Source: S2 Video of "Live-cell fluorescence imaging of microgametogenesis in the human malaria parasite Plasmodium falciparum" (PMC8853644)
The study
The authors develop live widefield imaging of male gametocytes (NF54 strain, inside human red blood cells) turning into male gametes, and use it to test inhibitors.

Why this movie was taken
It is part of the basic description of the early stages, without inhibitor. Gametocytes are activated in ookinete medium at about 21 °C. SiR-Tubulin (magenta) labels microtubules, WGA-488 (green) the host erythrocyte membrane, Vybrant DyeCycle Violet (blue) DNA. The main view is a 3D sectioned rendering in a box with XYZ axes; the inset marked MIP is a 2D maximum intensity projection. Z-steps 0.2 µm. Early stages were filmed within 0–10 min of activation, in bursts of up to 10 fluorescence frames separated by brightfield, so time may jump. No clock or scale bar is visible in the frames checked. Printed labels are the authors' interpretation.

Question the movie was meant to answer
How do the microtubules, DNA and host cell outline change, and how are they arranged relative to each other, early after activation?

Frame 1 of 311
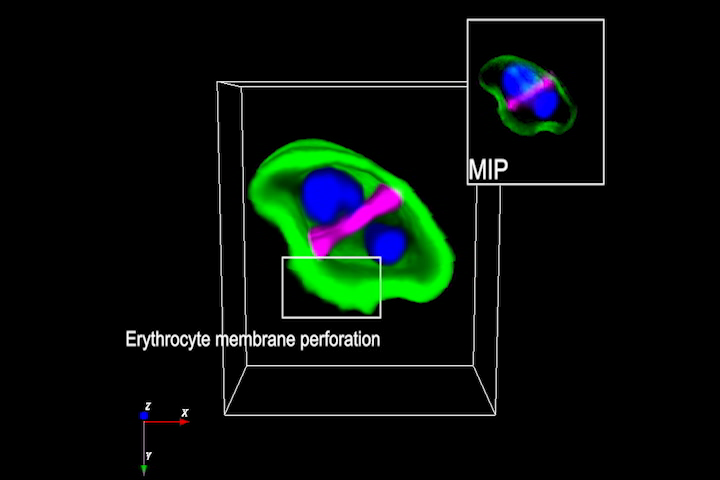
A male gametocyte inside its human red cell is turning into a gamete-producing cell, and its microtubules already form one thick bar between two DNA masses. WGA marks glycoproteins on the host cell surface, SiR-Tubulin the parasite's microtubules, and Vybrant Violet its DNA.

From other work, cooling and xanthurenic acid trigger the gametocyte to replicate its genome three times in roughly ten minutes, with spindles forming inside an intact nuclear envelope. Basal bodies meanwhile template axonemes in the cytoplasm, and the parasite breaks out of its vacuole and host cell so that up to eight flagellated gametes can leave. The movie asks how these programmes are arranged relative to one another.

Here the tubulin bar flares at both ends, which reach close to opposite sides of the host outline. The DNA lies along its flanks rather than at its ends, so this is not chromosomes pulled to two poles. The bar is probably an early spindle crossing a single lobed nucleus, though nascent axonemes between separating basal bodies could contribute, and sectioning may exaggerate the DNA split. The host cell is still an irregular, enclosing envelope. At the site labelled as perforation its membrane is ragged with a small protrusion, but I see no clear opening yet.

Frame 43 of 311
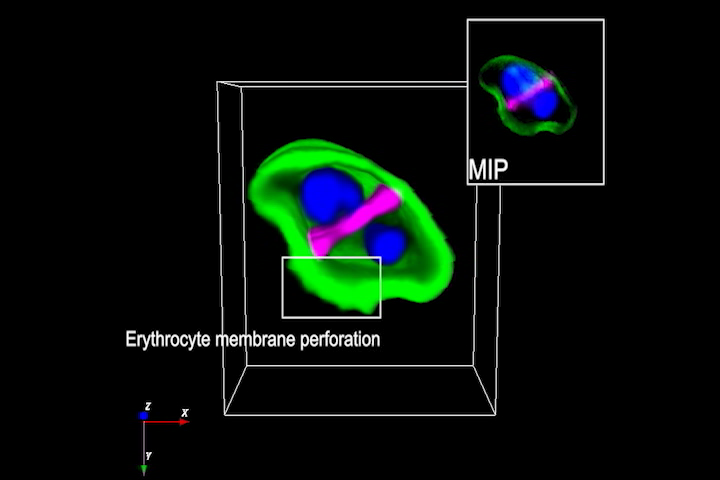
The gametocyte, its microtubule bar and its host cell do not visibly change over this interval. Tubulin, DNA and membrane match so exactly that this is probably one time point held for the label, so it cannot tell us that the spindle is stable or that replication has paused.

The projection does help with the arrangement. The two DNA masses come close together along the tubulin bar, and the bar's middle overlaps DNA signal while its ends extend beyond it. That fits a spindle crossing one lobed nucleus, with the gap in the sectioned view partly a product of sectioning, although overlap in projection cannot prove that the microtubules lie inside the nucleus.

WGA signal also continues around the host cell's edge at the labelled site. Any perforation there is therefore not a gap I can resolve in the rim, though a small hole facing the viewer could be hidden by projection.

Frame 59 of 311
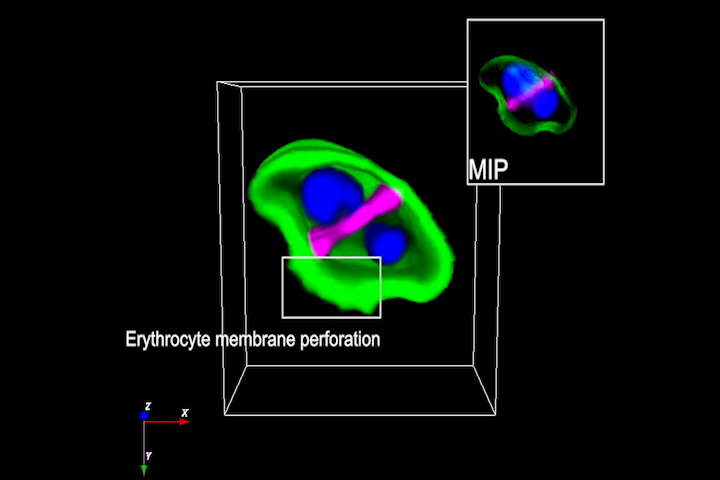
The gametocyte shows no new step: its microtubule bar, DNA and host membrane match the earlier view, so this is most likely still the same held time point and says nothing about how fast the spindle or the host membrane is changing.

The held view does show how little room separates the microtubules from the host surface. One flared end of the tubulin bar meets the WGA-labelled membrane in both views, so the microtubule array spans nearly the full width of the host cell here. The parasite's own membrane and the vacuole membrane, if still intact, would have to fit within that narrow, unresolved space. Nearly all the detectable tubulin lies in this one bar, with no cortical cage or looping filaments. That fits a stage before long axonemes have grown, although thin or weakly labelled ones could be missed. Nothing suggests the bar is pushing the membrane open, since the labelled perforation site lies to one side of the bar's other end.

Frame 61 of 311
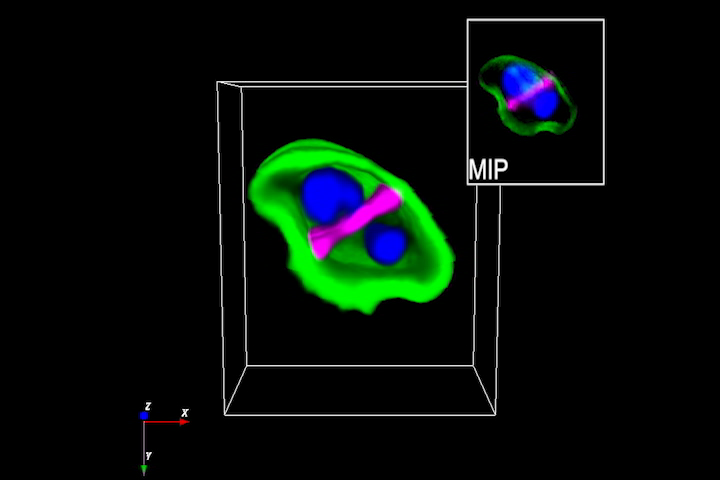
The gametocyte and its host cell are unchanged: only the perforation label has gone, while tubulin, DNA and WGA signal stay the same, so no biological step can be read from this interval.

With the site uncovered, the host membrane's ragged edge can be followed from beside the nearer end of the microtubule bar to the small protrusion, with a continuous band of WGA signal along it. The host surface is therefore distorted here but not visibly open. From other work, gametocytes release a perforin-like protein, PPLP2, that permeabilises the red cell membrane before the cell opens widely. Pores of that kind could be far too small to interrupt WGA staining, so the unbroken rim does not rule out permeabilisation. The raggedness might reflect local weakening of the membrane and its skeleton, but an already irregular host surface or the rendering threshold could look similar.

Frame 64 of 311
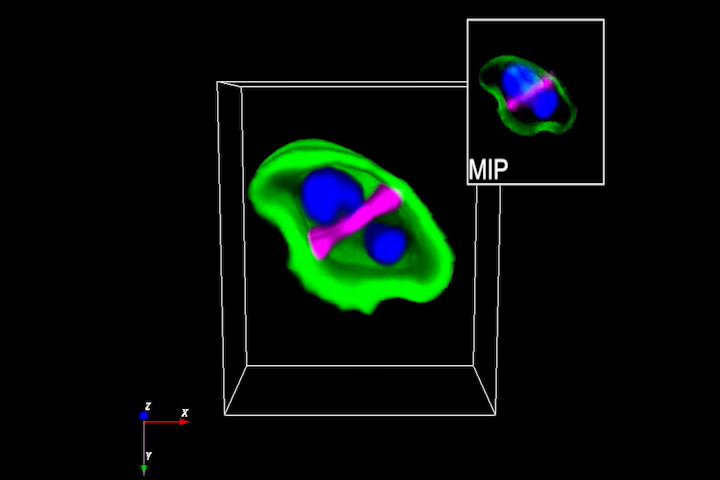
The gametocyte and its host cell show no change: the microtubule bar, both DNA masses and the WGA-labelled membrane keep the same shape and position, so this is most likely still the held time point and gives no rate for spindle growth, DNA replication or host cell opening.

One detail adds to the earlier reading. The DNA mass on one side of the bar is clearly larger than the other, and its edge is notched near the bar. Two finished daughter genomes would be expected to match in size, so the inequality fits better with a single lobed nucleus cut unevenly by the sectioned view. The notch could be where chromatin makes room for the microtubule bundle, though the rendering threshold could also carve it. DNA dye signal in a thresholded rendering is no measure of genome copies, so how many rounds of replication are complete remains unknown.

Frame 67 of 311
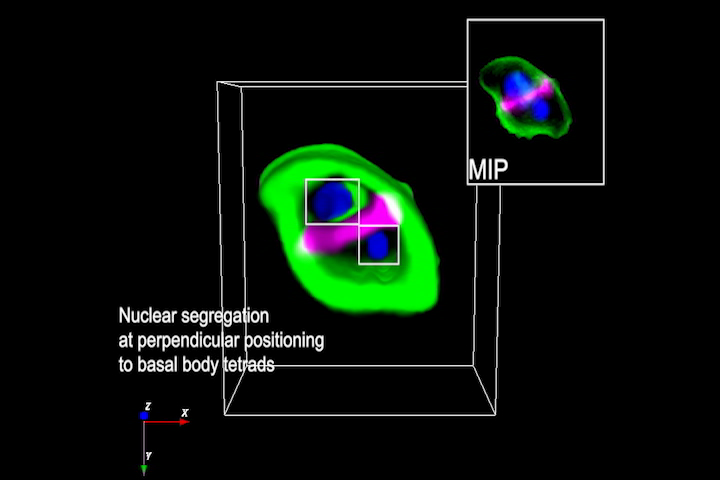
The gametocyte has now moved on in time: its microtubule bar has broadened, most of all at the ends, while the DNA still lies on either side. Microtubules are probably being added, since tubulin signal in the projection also rises by almost half, though threshold and focus can thicken a rendered bar. In P. berghei, two basal body tetrads with starting axonemes sit at the ends of the first spindle (PMC8789139), so the wide ends may be where axonemes begin. The basal bodies are unlabelled here.

The authors call this nuclear segregation perpendicular to the tetrads. The arrangement fits, but in the projection the DNA masses still come close to the bar, so one lobed nucleus remains possible. Both masses lose about 60% of their sectioned area, and DNA signal falls in the projection too. A loss shared by both masses and both views fits dye bleaching or display scaling better than movement out of section or loss of genome; compaction could add to it.

The host cell's deep notch becomes shallower and small projections multiply along the side labelled as perforated, suggesting a deformable membrane. WGA signal still surrounds the parasite and looks stronger overall, so the thicker rim is not reliable. The bar's ends now overlap it, with a slight bulge beside one end. Pushing by the array is possible but unproven.

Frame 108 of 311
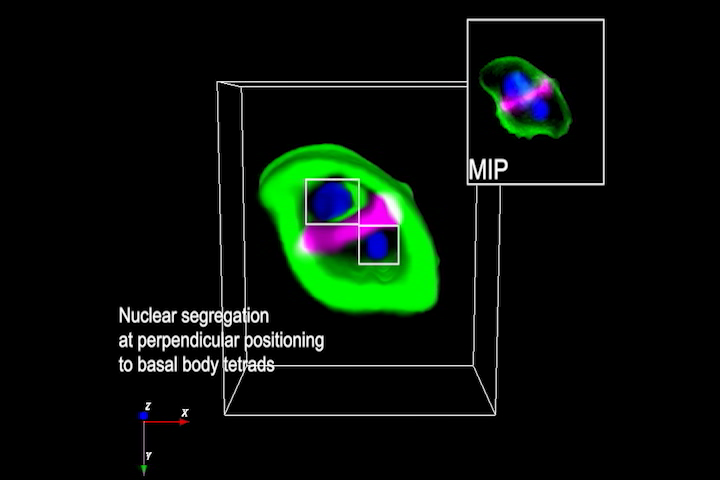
The gametocyte shows no new step: its microtubule bar, DNA masses and host membrane match the previous view, so this is most likely one time point held for the label. It cannot show the DNA masses separating, and "segregation" here rests on their arrangement rather than on movement.

The held view does show WGA signal away from the outer rim, as a thin curved band between the larger DNA mass and the bar. The simplest explanation is host membrane dipping inward, or lying above or below the nucleus and exposed by the sectioning. If WGA had instead reached parasite or vacuole membranes, the host membrane would probably have to be permeable already, but the band alone cannot show that. It is also not evidence of a membrane dividing the nucleus, because the projection still shows DNA signal reaching the bar from that side.

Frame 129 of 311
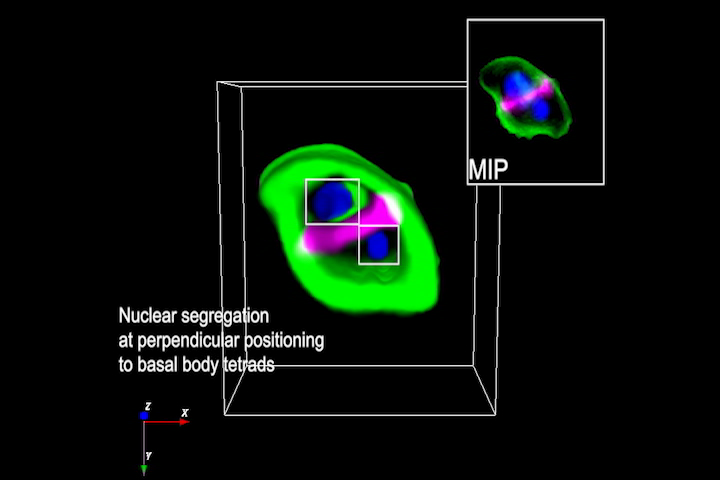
The gametocyte takes no visible step here: the microtubule bar, both DNA masses and the host membrane keep their shape and place, apart from differences at the DNA edges too slight to read as chromatin movement. This is most likely still the held time point, so it cannot show whether the DNA masses are separating.

The host outline does add to the geometry. The microtubule bar crosses the cell's narrower dimension, while the two DNA masses lie roughly along its longer one. If the bar is the spindle, its poles sit where there is least room and the chromatin occupies the roomier ends. The array may have widened the cell little so far, or the host's shape may have limited how the parasite could orient it. One arrangement cannot separate these, and the unlabelled parasite surface, rather than the red cell, may set the real boundary.

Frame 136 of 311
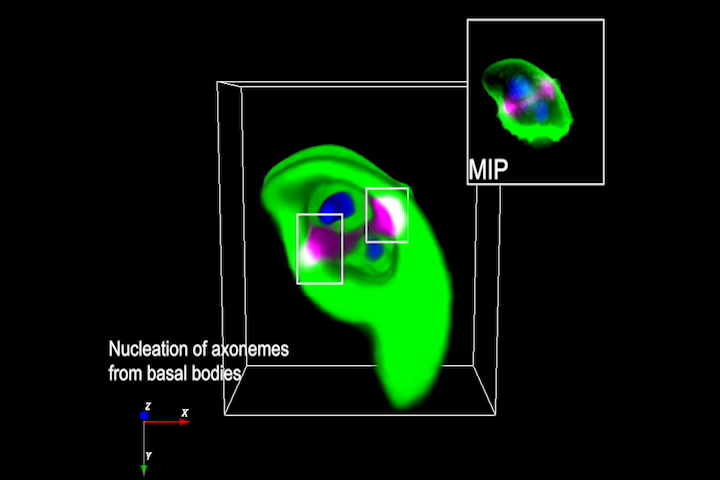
The gametocyte's microtubules are redistributing from one continuous bar toward its two ends, while a second, much brighter WGA-labelled body appears against one side of the host cell. In the sectioned view the bar's middle dims and thins until two tubulin clusters stand out. In the projection the bar stays continuous, but its middle falls from about 80% to 53% of the brightness of its ends. This could be axonemes starting at basal bodies, the authors' reading, or the first spindle splitting toward its poles; in P. berghei a spindle marker extends as a bridge and collapses into two points within minutes (PMC10499817). No separate axoneme filament is resolved. The DNA masses stay on either side, with no clear separation.

The bright WGA-labelled mass first bulges beyond the smaller DNA mass, then forms a long lobe. Swelling of the host is unlikely, because the projection keeps the host's ragged outline and its rim roughly doubles in brightness on that side while the far side hardly changes. A neighbouring cell moving in fits better. The projection shows only a short, faint bulge and no long lobe, so it seems to lag behind the sectioned view. WGA signal now also surrounds both DNA masses, probably as out-of-focus light from the bright newcomer or overlying membrane; it is not good evidence that WGA has entered a permeabilised host.

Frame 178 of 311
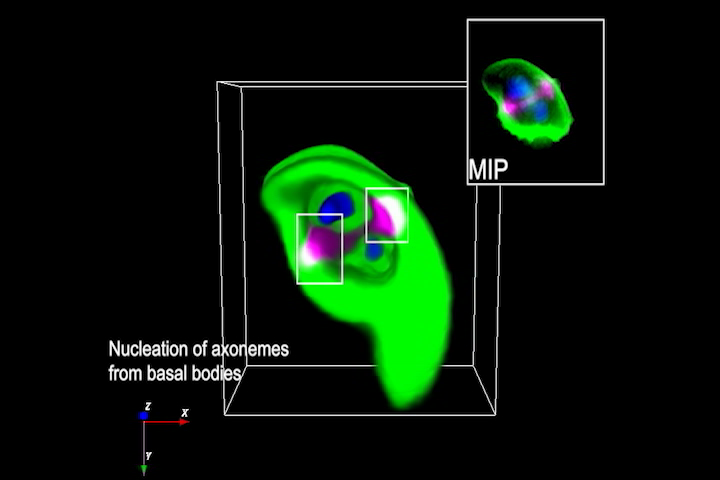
The gametocyte takes no further step: its two tubulin clusters, DNA masses and host membrane match the previous view, so this is most likely the same time point held for the label. Axoneme growth cannot be timed from it.

The held view does show that the two clusters are probably still joined. A thin, dimmer tubulin bridge runs between the DNA masses, and the projection shows a continuous line about half as bright as its ends. The projection lacks the long WGA-labelled lobe beside the host, however, so it probably shows a slightly earlier moment and cannot prove that the bridge is intact in the sectioned one. Spindle microtubules and new axonemes may coexist here. Related work describes nuclear and cytoplasmic microtubules organised from linked sites across the nuclear envelope (PMC8789139), which would place both at the same poles.

One cluster is a wedge spread along the host's edge, across the bridge's axis. That could be several short axonemes starting to follow the cell periphery, or simply a flared spindle pole; four neighbouring axonemes would be hard to resolve individually by widefield imaging.

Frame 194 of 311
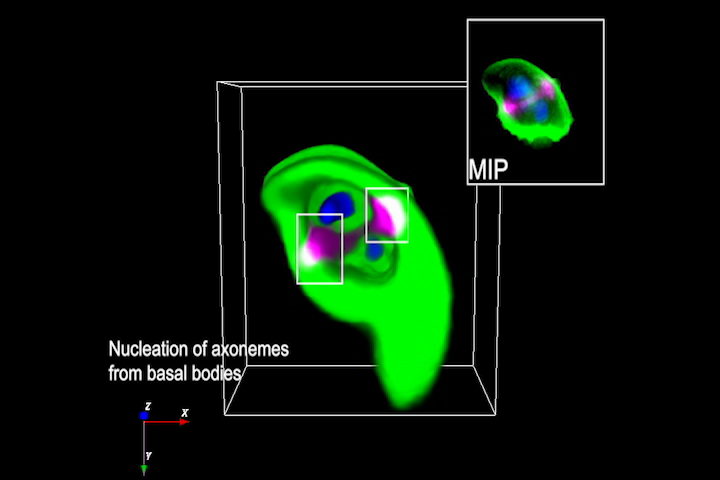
The gametocyte takes no further step: its tubulin clusters and the bridge between them, both DNA masses and the WGA-labelled host surface all stay the same. This is most likely still the held time point, so it says nothing about whether axonemes are elongating or have stalled.

The long WGA-labelled lobe contains no detectable tubulin or DNA in the sectioned view. It is therefore unlikely to be an emerging male gamete, which from other work would carry an axoneme and, if complete, a nucleus. A neighbouring cell cut near its surface remains the better reading, because the lobe is brighter than the host and the host's own outline is still traceable in the projection. The projection does not include the lobe, so it cannot test this further. The parasite's microtubules and chromatin stay grouped within the host, and both tubulin clusters overlap WGA signal at their outer edges. The presumed basal body sites thus lie close to the host surface on opposite sides, although this overlap cannot show contact, because the parasite's own membrane is unlabelled and depth blur mixes nearby signals.

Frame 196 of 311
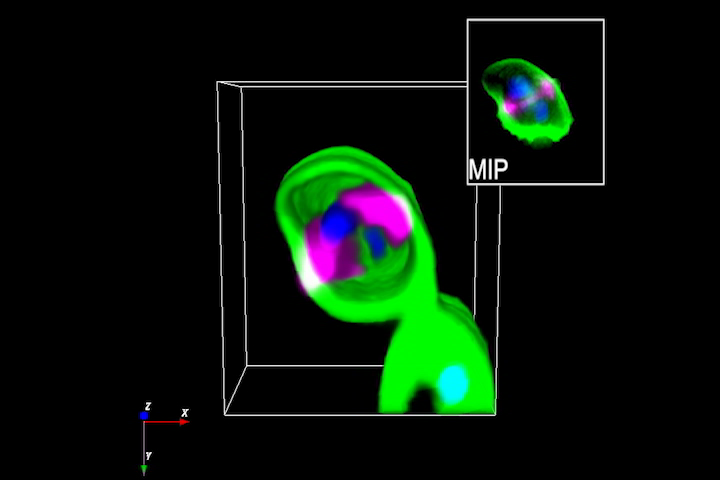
The gametocyte's microtubules now spread from its two poles along the cell's edge, which fits axonemes starting to elongate around the periphery. Each tubulin cluster has become a broad, bent band: one reaches along the host margin and past the larger DNA mass, while the other runs up that mass's flank and sends a dimmer sheet inward. The bridge between them is no longer continuous in the sectioned view, so the first spindle may have split or disassembled. The projection has not updated, however, and cannot confirm this; the sudden step suggests that time has been skipped. The DNA masses remain between the clusters, closer together if anything, which gives no support for progressive segregation.

The host cell is now a rounder, compact cup, and WGA no longer rings each DNA mass separately, as expected if the rings were haze or overlying membrane.

The WGA-labelled body beside the host now shows its own DNA signal and a narrow link to the host. Because red cells lack nuclei, this is probably a neighbouring infected cell touching or drifting in, though shed parasite material is possible.

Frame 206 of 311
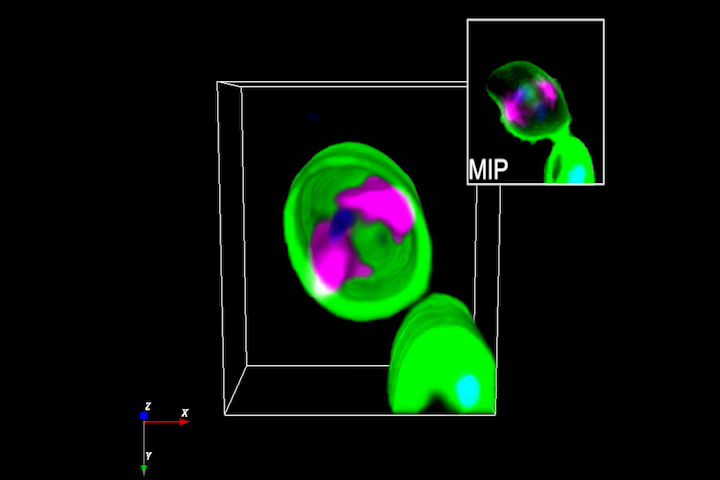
The gametocyte's microtubules now sit mainly in two arrays on opposite sides of the cell, consistent with loss of the spindle bridge as axonemes start around the periphery. The projection has now updated: the middle of the old bar falls from about half to about 13% of the brightness of its ends, which supports the earlier sectioned view. The inward tubulin sheet has shrunk to a short spur, while both outer bands persist. No single axoneme is resolved.

Both DNA masses fade, and the smaller almost vanishes from the sectioned view. The projection loses about two-thirds of its DNA signal as well, so movement out of section cannot be the main cause. Genome loss is unlikely; bleaching or display scaling is the simplest explanation, and chromatin spreading could contribute.

In section the host cell becomes a smoother oval as its link to the neighbouring body narrows and parts. The projection still shows the pointed shoulder, ragged edge and a thin connection, so it probably trails the section and the rounding is not yet confirmed there. It does show the neighbour arriving as a lobe, broadening to the field edge, then revealing a hollow and DNA of its own. That supports a separate infected cell, and the host rim facing it dims as less of its light overlaps.

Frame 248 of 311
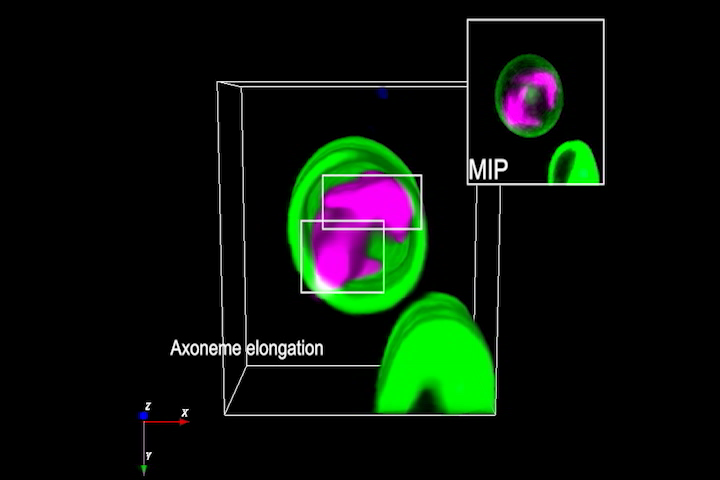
The gametocyte's microtubules extend from two separate clusters into a curved, nearly joined array, consistent with axonemes elongating around the cell periphery, as the authors label it. The tubulin patches broaden and a dimmer sheet joins them along one flank, while the projection shows arcs around a tubulin-poor centre and nearly twice the tubulin signal. This link follows the side rather than the old spindle's central path, so it does not look like the spindle re-forming. Lost DNA signal may have unmasked part of it, and individual axonemes remain unresolved.

The gametocyte's remaining DNA signal disappears early in the interval, and the neighbour's fades more gradually to almost nothing. That shared loss makes bleaching or display scaling likelier than chromatin spreading, so replication and segregation can no longer be followed here.

The projection now shows the host cell rounding into a smooth oval as its pointed corner, small surface projections and neck to the neighbour disappear. This fits the rounding up that P. falciparum gametocytes undergo inside the red cell before egress (PMC4194377). Its WGA outline stays continuous, so the parasite still appears enclosed. The last part is probably a held view.

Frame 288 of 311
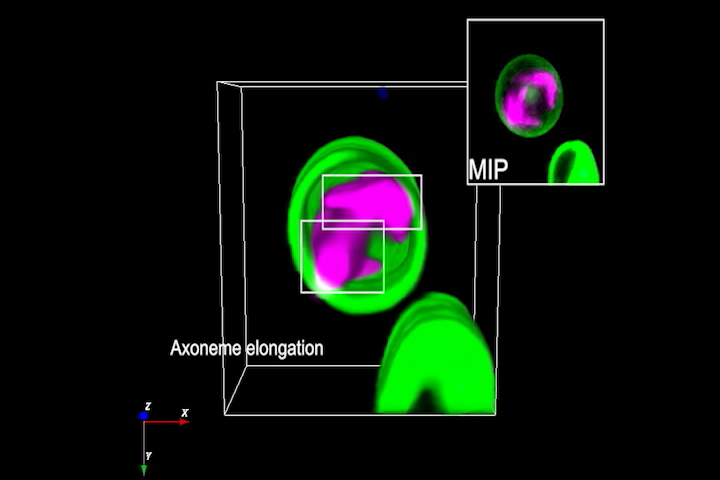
The gametocyte takes no further step: its tubulin arrays, its WGA-labelled host surface and the neighbouring cell all match the previous view, so this is most likely one time point held for the label. "Axoneme elongation" therefore rests on the earlier change in shape, and no growth rate can be read here.

The held view does clarify the arrangement. In the projection the two brightest tubulin arrays curve along opposite sides of the cell, around a centre with little tubulin. Two basal body groups at opposite poles, each sending axonemes around the periphery, would give this layout, and the nucleus probably occupies the centre, though its DNA signal is gone. Basal bodies and axoneme tips are not resolved, so growth direction is unknown.

A trace of tubulin signal lies just outside the host rim where one array meets it. The WGA rim continues there, so blur or a closely pressed array is likelier than an emerging flagellum.

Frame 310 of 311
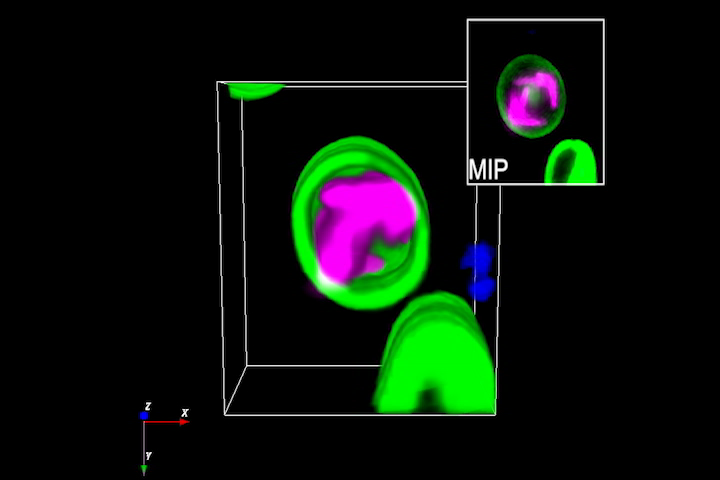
The gametocyte's microtubules become more continuous along one side of the cell, consistent with axonemes still lengthening or gathering into thicker bundles around the periphery. The dim tubulin sheet between the two arrays gradually fills in until they form one bent band, while the opposite flank stays open. The projection supports only a modest increase: its tubulin area grows by about 7%, and its arcs still curve around a tubulin-poor centre, so rendering or display scaling may exaggerate the filling.

The host cell hardly changes shape, shrinking by about 3% in section, and its WGA rim stays closed. The tubulin trace outside it forms no filament, so no gamete is seen emerging by the end. Slightly stronger WGA signal at the projected centre adds to a spot already there; it is more likely host membrane or blurred signal above and below the nucleus than dye entry, which should spread around the parasite.

The gametocyte's DNA signal does not return. DNA dye signal appears abruptly outside both cells, without tubulin or a matching spot in the projection, so amplified background or debris is likelier than expelled chromatin.

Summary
A male gametocyte inside a red cell reorganises its microtubules while its host rounds up, all within the first ten minutes or so after activation. The movie has no clock and many held views, and from about frame 134 the projection lags the sectioned view, so only order can be read, not rates. From other work, the parasite replicates its genome three times on intranuclear spindles while basal bodies build axonemes in the cytoplasm (PMC8789139).

In frames 1–64 one microtubule bar, probably the first spindle, crosses the cell between two DNA masses inside an irregular host. By frame 67 the bar's ends are broader. By frame 136 tubulin concentrates at both ends, with a thin bridge remaining. The bridge is broken in section by frame 196 and nearly gone from the projection by 206, as tubulin spreads along the cell's edge. By frames 248–310 it forms curved peripheral arrays, consistent with elongating axonemes. The gametocyte's DNA signal falls from frame 65 onward and is gone by about 217, probably through bleaching or display scaling. A second, brighter infected cell drifts against the host from about frame 133. The host becomes a smooth oval with a closed WGA rim, and no gamete emerges.

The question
The movie answers this partly. The microtubule sequence is clearest: a bar (frames 1–67), two polar clusters (136), then peripheral arrays (196–310). The early DNA arrangement is also clear, with masses flanking the bar rather than sitting at its ends. Progressive segregation is not shown, because the masses never clearly separate and their signal is lost. The host outline changes from irregular to oval, with microtubule ends close to its surface throughout. The labelled perforation in frame 1 shows a ragged rim but no resolved opening, and small projections multiply on that side before the outline smooths. The bulge and lobe at frames 133–195 belong to the neighbour, not to the host. Basal bodies, nuclear envelope and individual axonemes are unlabelled or unresolved, so "nucleation from basal bodies" remains the authors' reading.

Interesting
The DNA masses differ about twofold in sectioned area and stay beside the bar (frames 1–196). This could mean one lobed nucleus wrapped around its spindle rather than two separated genomes. In P. berghei, kinetochores spread along the whole spindle, often arched around the nuclear mass (PMC7340582), which fits DNA lying along the bar. I am moderately confident, since sectioning can create a false gap. Labelling the nuclear envelope and kinetochores, with expansion microscopy, would test it.

The bar's middle fades from about 80% to 13% of its ends in the projection (frames 67–206) while total projected tubulin changes little; tubulin signal then about doubles as peripheral arrays grow (206–310). Early redistribution may thus give way to new polymer. A spindle splitting into its poles would also empty the middle. Confidence is low to moderate, because saturation and scaling affect brightness. Photoconvertible tubulin, with basal body and spindle markers, could trace any transfer.

The host rounds up while its WGA rim stays closed (frames 196–310). The parasite's own rounding up, known to precede egress in P. falciparum (PMC4194377), is the simplest cause; loss of host membrane skeleton or small pores letting in water could add to it. I am confident of the rounding but unsure of the cause. Fluorescent dextrans of graded size, a spectrin label and PPLP2-deficient parasites would separate these.

